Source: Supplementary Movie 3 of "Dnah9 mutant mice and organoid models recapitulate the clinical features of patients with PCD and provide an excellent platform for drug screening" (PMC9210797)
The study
The authors study DNAH9, a dynein heavy chain of the outer dynein arms of motile cilia, after finding DNAH9 variants in a boy with primary ciliary dyskinesia. They made Dnah9 knock-down mice with CRISPR/Cas9 and grew airway organoids in Matrigel from airway tissue of 10-week-old wild-type and knock-down mice.

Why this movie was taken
It is the wild-type organoid recording; a companion movie shows a Dnah9 knock-down organoid. Such recordings were used to measure ciliary beat frequency. Single panel, greyscale transmitted light, no fluorescent marker, no drug treatment stated. Filmed at room temperature (25 °C) with a 40× objective. Stated capture rate 200 frames per second, playback 5 frames per second; no clock is printed, and it is not certain that every file frame is one captured frame (5 ms). The legend gives a 100 µm scale bar, but none is visible in the first or last frame.

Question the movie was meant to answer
Is there ciliary movement in a wild-type airway organoid, and if so, where is it and how fast and regular is it?

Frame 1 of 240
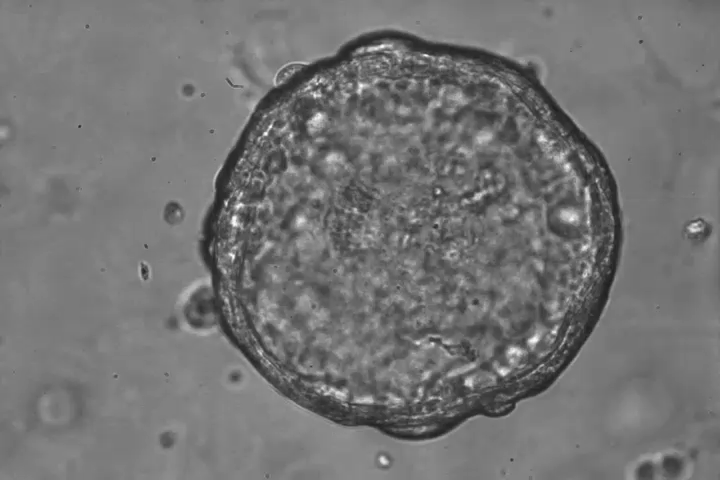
This airway organoid is a closed epithelial sphere grown from wild-type mouse airway cells. In Matrigel such spheres normally keep basal cells against the gel, while multiciliated and secretory cells turn their apical faces toward an enclosed lumen, so cilia would beat inward into trapped fluid and mucus. Each motile cilium bends because dynein arms burn ATP to slide its microtubule doublets past one another. The outer arms largely set beat frequency and power, and in human airway cilia DNAH9 is a heavy chain of the distal outer arms. This wild-type recording therefore shows what intact Dnah9 supports, as the baseline for the knock-down.

Here the epithelium looks intact: a continuous, layered wall encloses the sphere, with a few cells bulging from its outer face and isolated rounded cells or debris nearby. The mottled centre probably combines epithelium seen face-on, above or below the lumen, with luminal material. Finely streaked patches near the centre could be ciliary tufts or mucus and shed cells; unlabelled contrast cannot separate them. One still frame cannot show beating, so the test is whether any patch changes rhythmically while the wall stays still. At 25 °C, mammalian cilia should beat more slowly than at body temperature.

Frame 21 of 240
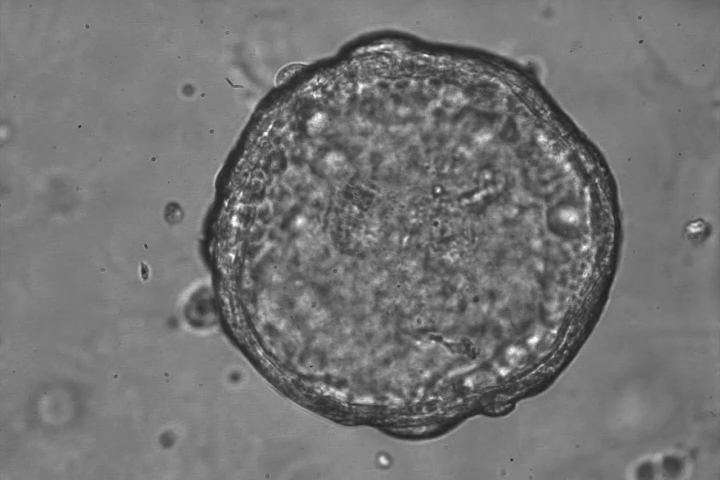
Multiciliated cells along the inner face of the wall are probably already beating. Small separate patches there brighten and darken about one and a half to four and a half times over these 20 frames (100 ms if each frame is one 5 ms capture), while the wall beside them stays still. Cilia sweeping across the light path at an apical surface seen from the side would do this; vibration would shake the whole organoid together. Frequency and regularity need more cycles.

The centre behaves differently. The fine grain of the streaked patch and the clump near the lower wall do not flicker; both slide slowly and smoothly away from that wall, by about half a percent of the organoid's diameter. A small bright particle and the dark particle below it go the same way. They are probably mucus or shed cells carried by luminal fluid, since the epithelium itself neither contracts nor rotates. Compression smooths the first frame and redraws the whole picture, empty gel included, every 12 frames, so those sudden steps are not biology.

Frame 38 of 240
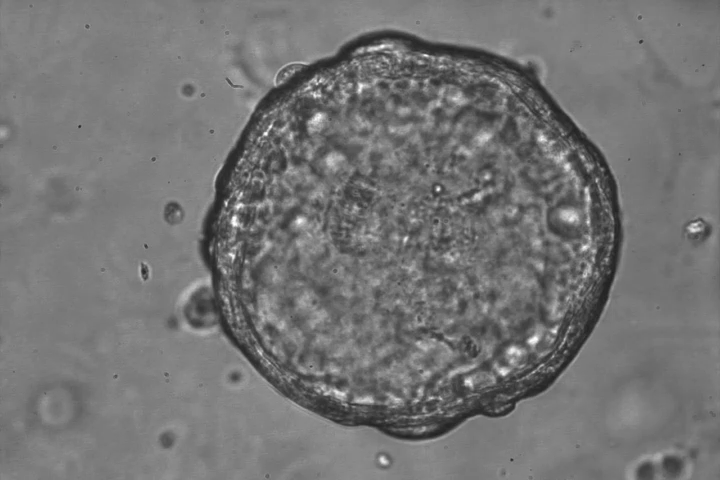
Ciliary beating most likely continues along the inner rim. The patches flicker again at about the rates they had before, roughly two cycles in 17 frames for slower ones and nearly four for the fastest, opposite the vacuole-like body. Different rates in neighbouring patches argue against a lamp or camera flicker, which would impose one rhythm everywhere, and fit separate groups of multiciliated cells each setting its own pace through its own dynein activity.

In the lumen, the streaked patch's grain and the clump near the lower wall each move on by about another half percent of the organoid's diameter, away from that wall. Their motion is smooth from frame to frame and shows no back-and-forth at the beat rate, as expected if they ride a net current or sit too far from the cilia to feel single strokes. The pale beads beside the clump's tail soften as it moves, probably because it turns or changes depth.

The wall and vacuole-like body stay still, so this is luminal transport rather than tissue movement.

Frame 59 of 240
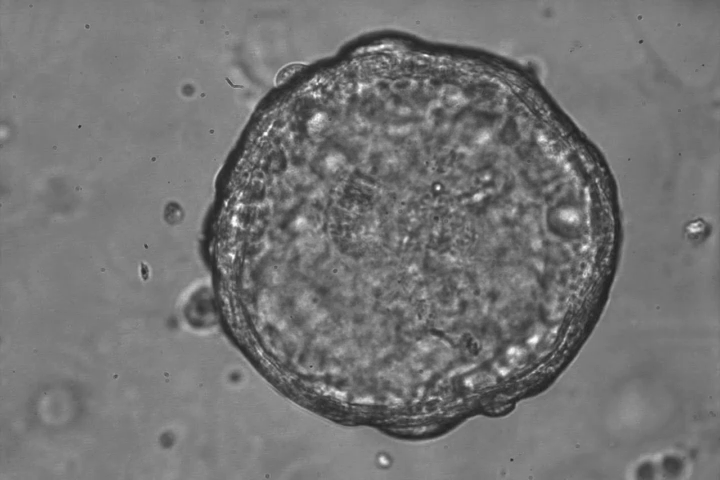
The rim cilia keep a steady rhythm, and the patches now clearly differ in pace. Two neighbouring patches beside the vacuole-like body go through about three cycles in these 21 frames, patches opposite it range from about two to more than four, and one close to the vacuole-like body, against the wall, manages fewer than two. The active patches are separated by quiet stretches of rim. That fits multiciliated cells interspersed with non-ciliated ones, although cilia out of focus would also look quiet and no cell borders resolve here.

Luminal material keeps sliding away from the lower wall. The light and dark bars of the streaked patch travel together, so the pattern is being carried rather than rearranged in place, and the patch shows no beat of its own. The clump moves by a similar half percent of the organoid's diameter, while the far end of its thin tail fades. That probably reflects tumbling or a change of depth, because the nearby wall stays equally sharp.

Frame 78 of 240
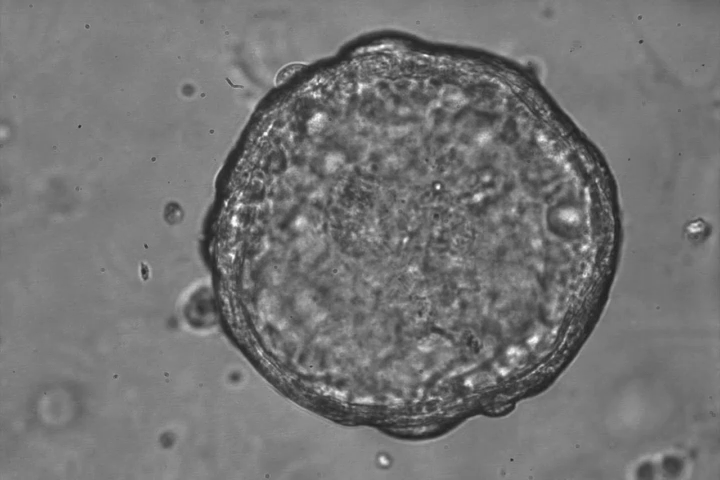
Ciliary beating along the inner rim probably persists unchanged, with about one to four cycles per patch over these 19 frames and each patch close to its own earlier rate. The stability matters: a repeating flicker held by the same patch through four intervals is what anchored, ATP-driven cilia would give, whereas drifting mucus would pass through once.

The luminal material behaves in just that one-way manner. The streaked patch's sharp bars soften into finer grain as they move on toward the side of the organoid opposite the clump, and fine streaks appear below the granular zone as new material comes into view or focus. These are changes in what is drifting past, not a spread of ciliary activity. The clump also advances, and a pale smear now lies along its tail. The small bright particle moves the same way but has slowed since the first interval.

The wall and vacuole-like body hold still, so the current is inside the lumen.

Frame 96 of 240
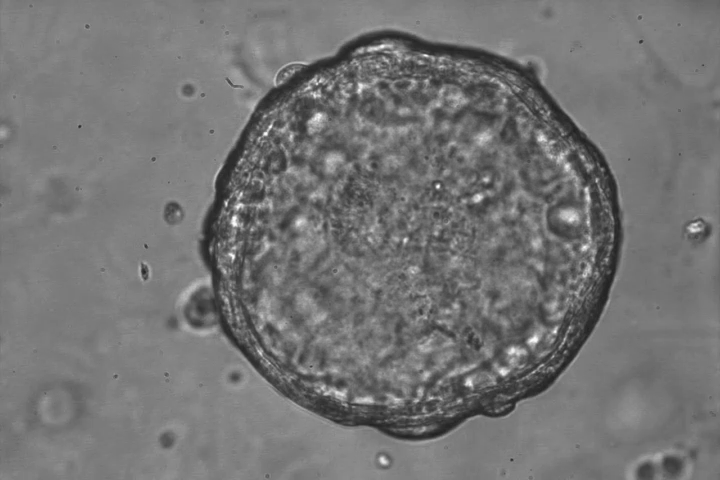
Most rim patches keep beating at their usual pace, but one on the side opposite the vacuole-like body, toward the top, loses nearly half its flicker strength while holding its rhythm at about two cycles in 18 frames. Its cilia may have shifted in focus, fallen out of step with one another so that their signals partly cancel, or made smaller strokes; unlabelled contrast cannot separate these. A loss of dynein drive across the organoid is unlikely because patches elsewhere are unaffected.

The streaked patch's grain and the clump continue to slide away from the lower wall by about half a percent of the organoid's diameter. The fine streaks below the granular zone fade, as passing or defocusing material would. A gap opens between the clump's body and its tail, suggesting that they lie in slightly different parts of the flow or that the piece is turning. No pattern in the central patch returns, so it gives no sign of beating.

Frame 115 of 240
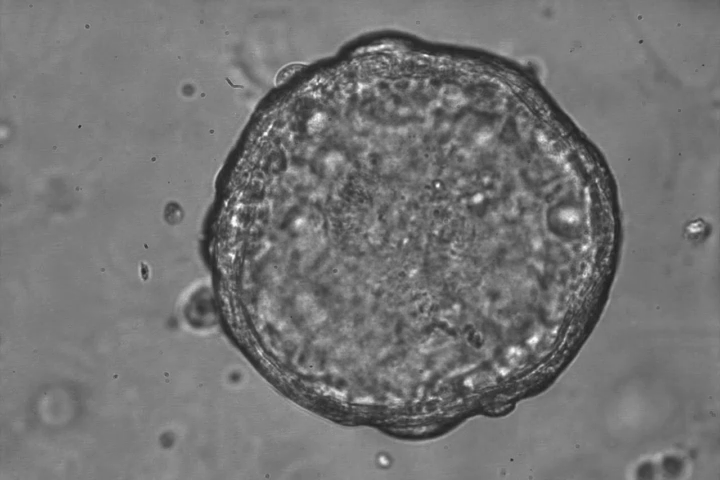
The rim cilia go on beating, with close to three cycles in 19 frames beside the vacuole-like body and about four in the fastest patches opposite it. The patch that weakened earlier stays weak but still rhythmic, so its cilia have not stopped.

The clearest change in the lumen is in the clump's tail, which darkens and bends into a kinked arch while body and tail together keep moving away from the lower wall. A loose piece of mucus or a string of shed cells would bend like this if its two ends met slightly different flow, or if it were turning in depth. It is not tethered, because the body itself advances. In the granular zone short curved streaks become more distinct, and one of the paired bright bodies above it dims, probably because material changes depth or crosses the light path.

The streaked patch's grain continues its steady one-way drift. Nothing in the lumen rocks at the beat rate, so the cilia probably act on it through a smoothed, net current.

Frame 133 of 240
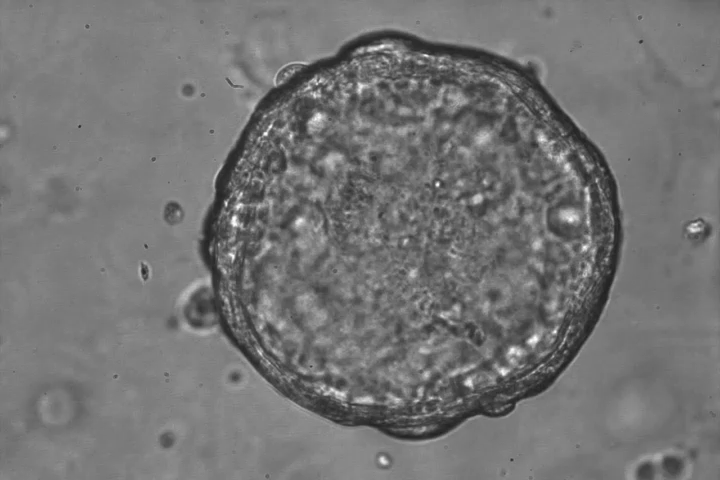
Luminal flow now looks more like a circulation than a single stream. The clump, the streaked patch's grain and the small bright particle keep moving away from the lower wall, while the upper of the paired bright bodies has slipped the opposite way by about one percent of the organoid's diameter since the start. In a closed lumen fluid pushed one way must return, so opposite motion at another place or depth is expected; the shift is small, however, and that body may instead be changing focus.

The clump's arched tail straightens and again joins the body, with a bright spot beside it. As the whole piece moves on, this is a change of shape during transport, not a swing back to an earlier position.

The rim patches that probably drive the flow still cycle steadily, nearly three times in 18 frames beside the vacuole-like body being slightly more than their average. A patch low on the opposite side flickers more weakly than before, without stopping.

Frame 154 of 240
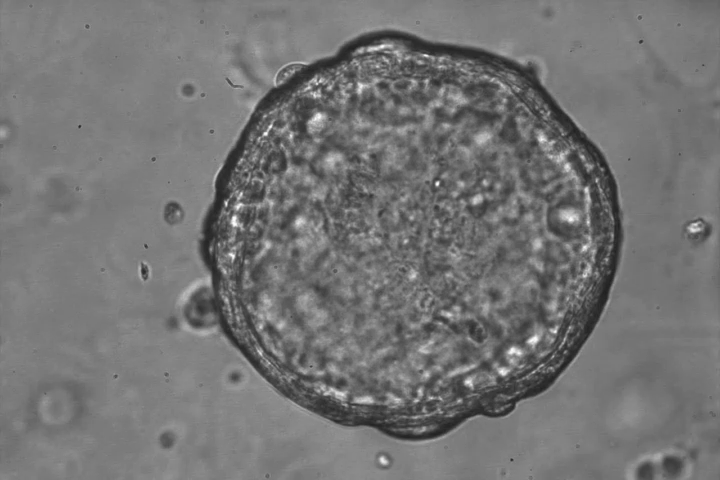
Cilia along the inner rim continue their rhythm, with nearly three cycles in 21 frames beside the vacuole-like body and about four in the fastest opposite patches. Their flicker changes value smoothly from one frame to the next, so the file is not holding the same capture for many frames.

The clump moves away from the lower wall somewhat faster than before, by about three quarters of a percent of the organoid's diameter, and its body becomes rounder with a less distinct edge. A tumbling cell cluster or mucus strand would round up when seen more nearly end-on; folding or leaving focus could look alike. Entering faster fluid farther from the wall may explain the change in pace, but that is a guess.

In the streaked patch, darker oblique streaks come into view as the grain drifts on, and the granular zone's curved streaks give way to a straighter one. This follows the one-way movement of material and does not require cilia there. The wall does not move.

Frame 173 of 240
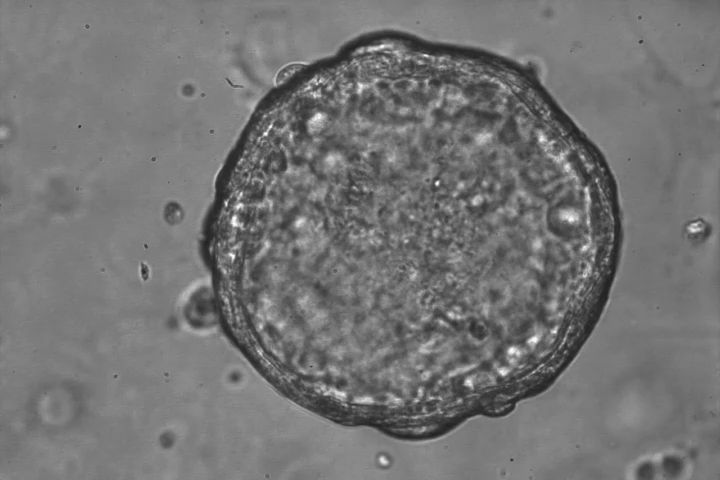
A patch of rim cilia opposite the vacuole-like body strengthens, its flicker growing by about half while it keeps a pace of just under two cycles in 19 frames, and the patch next to it that had weakened is back to its early strength. Better alignment among cilia in a patch, or a return to focus, would raise the signal without changing the dynein-set rhythm; larger strokes are also possible.

The lumen still shows transport rather than cycling. Short bright bars stand out below the oblique streaks of the streaked patch, but the grain around them has kept drifting the same way and no earlier pattern returns in place, so the resemblance to previous bars is not a beat. The clump advances by about another three quarters of a percent of the organoid's diameter, and its body loses its pale centre and becomes darker and more compact, probably as it turns.

The wall and vacuole-like body hold still.

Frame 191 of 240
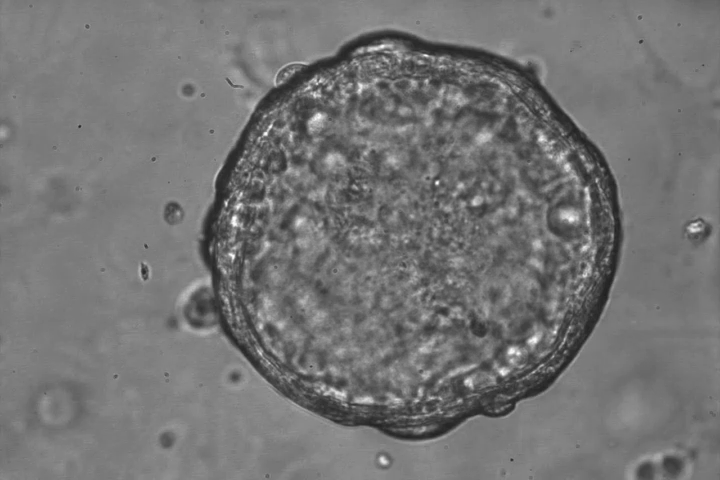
Rim cilia near the large rounded cell outside the wall become more conspicuous, their flicker nearly doubling at an unchanged pace of about two cycles in 18 frames. They were beating weakly all along, so this is probably cilia coming into step or into focus rather than starting to beat. Other rim patches keep their own rates.

The clump's continuous tail breaks into separate dark and bright pieces while the body, now dark and compact, keeps moving away from the lower wall. Flow could be shearing a loose strand of mucus or shed cells, or parts of it could be tilting out of focus; the picture alone does not decide.

The streaked patch's grain also continues its drift, which brings a compact dark area crossed by short bright bars into view, and the granular zone's rings and curves are replaced by finer grain. The epithelium is still, so luminal movement remains separate from the tissue around it.

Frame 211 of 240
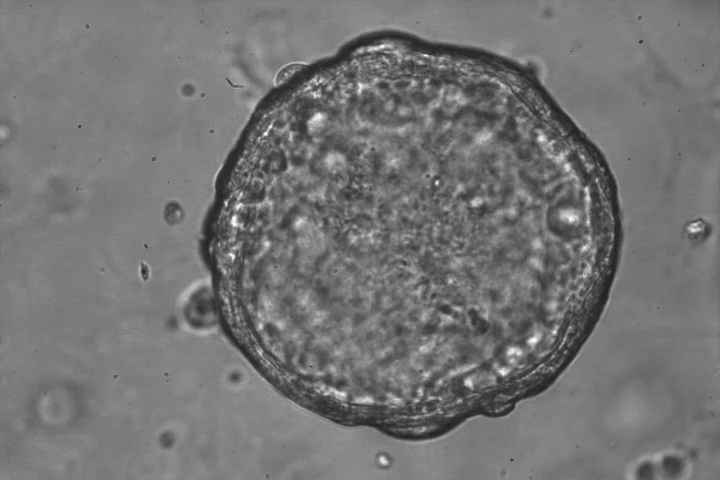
The rim patch near the large rounded outer cell grows stronger again and holds a regular pace of a little over two cycles in 20 frames. Three cycles pass in the neighbouring pair beside the vacuole-like body and about four in the fastest patches. Such lasting differences suggest that groups of ciliated cells beat at their own rates rather than as one synchronized sheet.

The clump's rounded body becomes longer and two-lobed and the dark piece beside it grows more distinct, while both keep moving away from the lower wall by about three quarters of a percent of the organoid's diameter. A small cluster of shed cells turning in the current would show its length in this way; two pieces sliding over one another would look similar.

The streaked patch's grain drifts onward and looks finer and more scattered, with no rhythm of its own. The vacuole-like body and wall remain in place, so the movement lies in the lumen and at the ciliated surface.

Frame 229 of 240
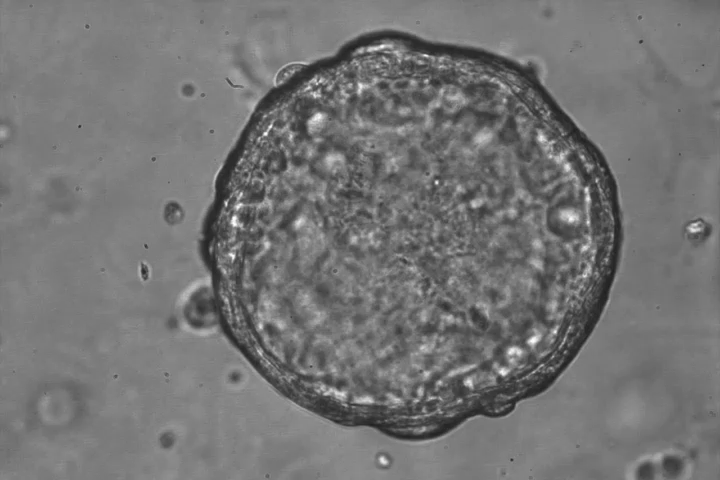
The rim cilia keep beating strongly near the large rounded outer cell, and a patch just below it, which had weakened midway through the recording, now flickers more strongly than at its low point. Their cycle remains about two in 18 frames, so signal strength varies more than pace. Changes in alignment or focus explain that more easily than changes in dynein activity, though stroke size cannot be excluded.

The clump travels on, away from the lower wall, and its two-lobed body becomes a smaller, paler oval while the dark piece beside it persists less sharply. Continued tumbling or loss of focus would do this.

In the streaked patch scattered grain gathers into darker oblique and short transverse streaks during its one-way drift. Central material is therefore carried, while rhythmic movement belongs to the rim. This wild-type organoid has regular, probably ciliary movement, which is consistent with intact Dnah9 but does not by itself show what the protein contributes.

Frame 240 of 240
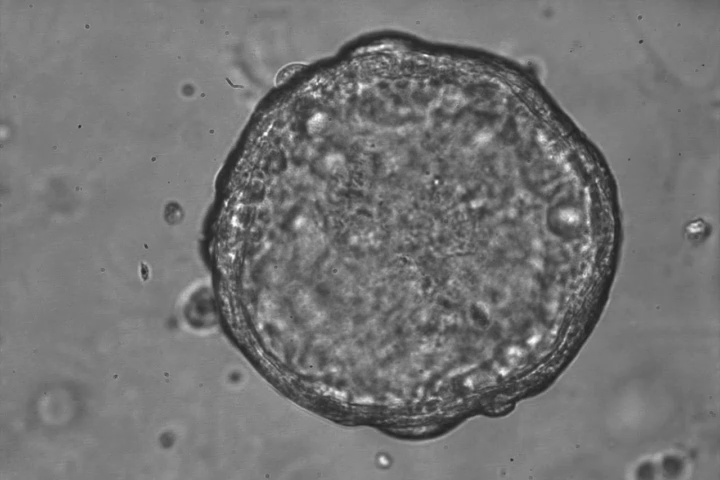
The cilia are still beating when the recording ends: rim patches pass through about one to two and a half more cycles in these 11 frames. One patch beside the vacuole-like body has completed about 34 cycles since the start at 6.9 frames each, varying by less than a tenth, so its rhythm is regular. At 5 ms per frame that would be about 28 Hz, well above the 12.6 Hz reported for mouse tracheal cilia at room temperature (PMC4199259); the true frame interval may therefore be longer.

The clump makes one more short advance with little change of shape, while the dark piece beside it softens. In all it has travelled about 7 to 10 percent of the organoid's diameter from its starting place near the lower wall. The streaked patch's grain has gone about 5 percent and the bright particle 2 percent in much the same direction. The paired bright bodies have moved 1 to 2 percent the other way.

The wall has not moved. Beating rim cilia stirring luminal fluid is the simplest account.

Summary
In this wild-type airway organoid, rhythmic movement lines the inner face of a still wall, as expected if multiciliated cells face the enclosed lumen and dynein bends their cilia. Separate rim patches brighten and darken from frame 1 to 240, each at its own rate, about 5 to 15 frames per cycle. Individual cilia are not resolved, so ciliary beating is inferred from the rhythm and place.

Meanwhile luminal material is carried slowly and smoothly. The clump travels from near the lower wall toward the centre by about 7 to 10 percent of the organoid's diameter; the streaked patch's grain moves about 5 percent and the bright particle 2 percent in much the same direction (compare frames 1, 59, 133, 191 and 240). The streaked patch has no beat of its own, so it is probably drifting mucus or shed cells.

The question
Yes: there is movement very probably due to cilia, located in some two dozen patches on the inner rim. Its rate is measurable in frames. The best patches are regular: one beside the vacuole-like body completes 34 cycles of 6.9 frames, varying by about 7 percent; others vary by up to about 28 percent. At one 5 ms capture per frame, patches run at roughly 12 to 43 Hz, with a median near 24 Hz. Mouse tracheal cilia were reported at 12.6 Hz at room temperature (PMC4199259), so the true frame interval may be longer, or some flicker may count a stroke twice. Absolute frequency is therefore uncertain. The sudden step every 12 frames also affects empty gel and is compression.

The knock-down companion organoid also flickers rhythmically, mostly at 8 to 10 frames per cycle. It is more uniform and lacks the fastest patches, but one organoid of each kind cannot establish Dnah9's role.

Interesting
First, neighbouring patches differ in rate, up to threefold across the rim, although two beside the vacuole-like body share one rate and stay partly in step. Separate cell groups may set their own pace, with local coupling through fluid. I am confident of the different rates and unsure of coupling. Staining acetylated tubulin in the same organoid after high-speed recording would show whether each patch is one cell or a group.

Second, the paired bright bodies move 1 to 2 percent of the diameter against the clump and grain, as a circulating flow in a closed lumen would produce. I am confident of the clump's transport and moderately confident of the counter-motion; a difference in depth or focus could mimic part of it. Tracking beads at several depths, with and without a dynein inhibitor, would test it.

Third, flicker strength waxes and wanes while pace holds, most clearly near the large rounded outer cell after frame 173. Cilia coming into step, changing focus or changing stroke size could each do this. Side-view imaging of single cilia would separate them.

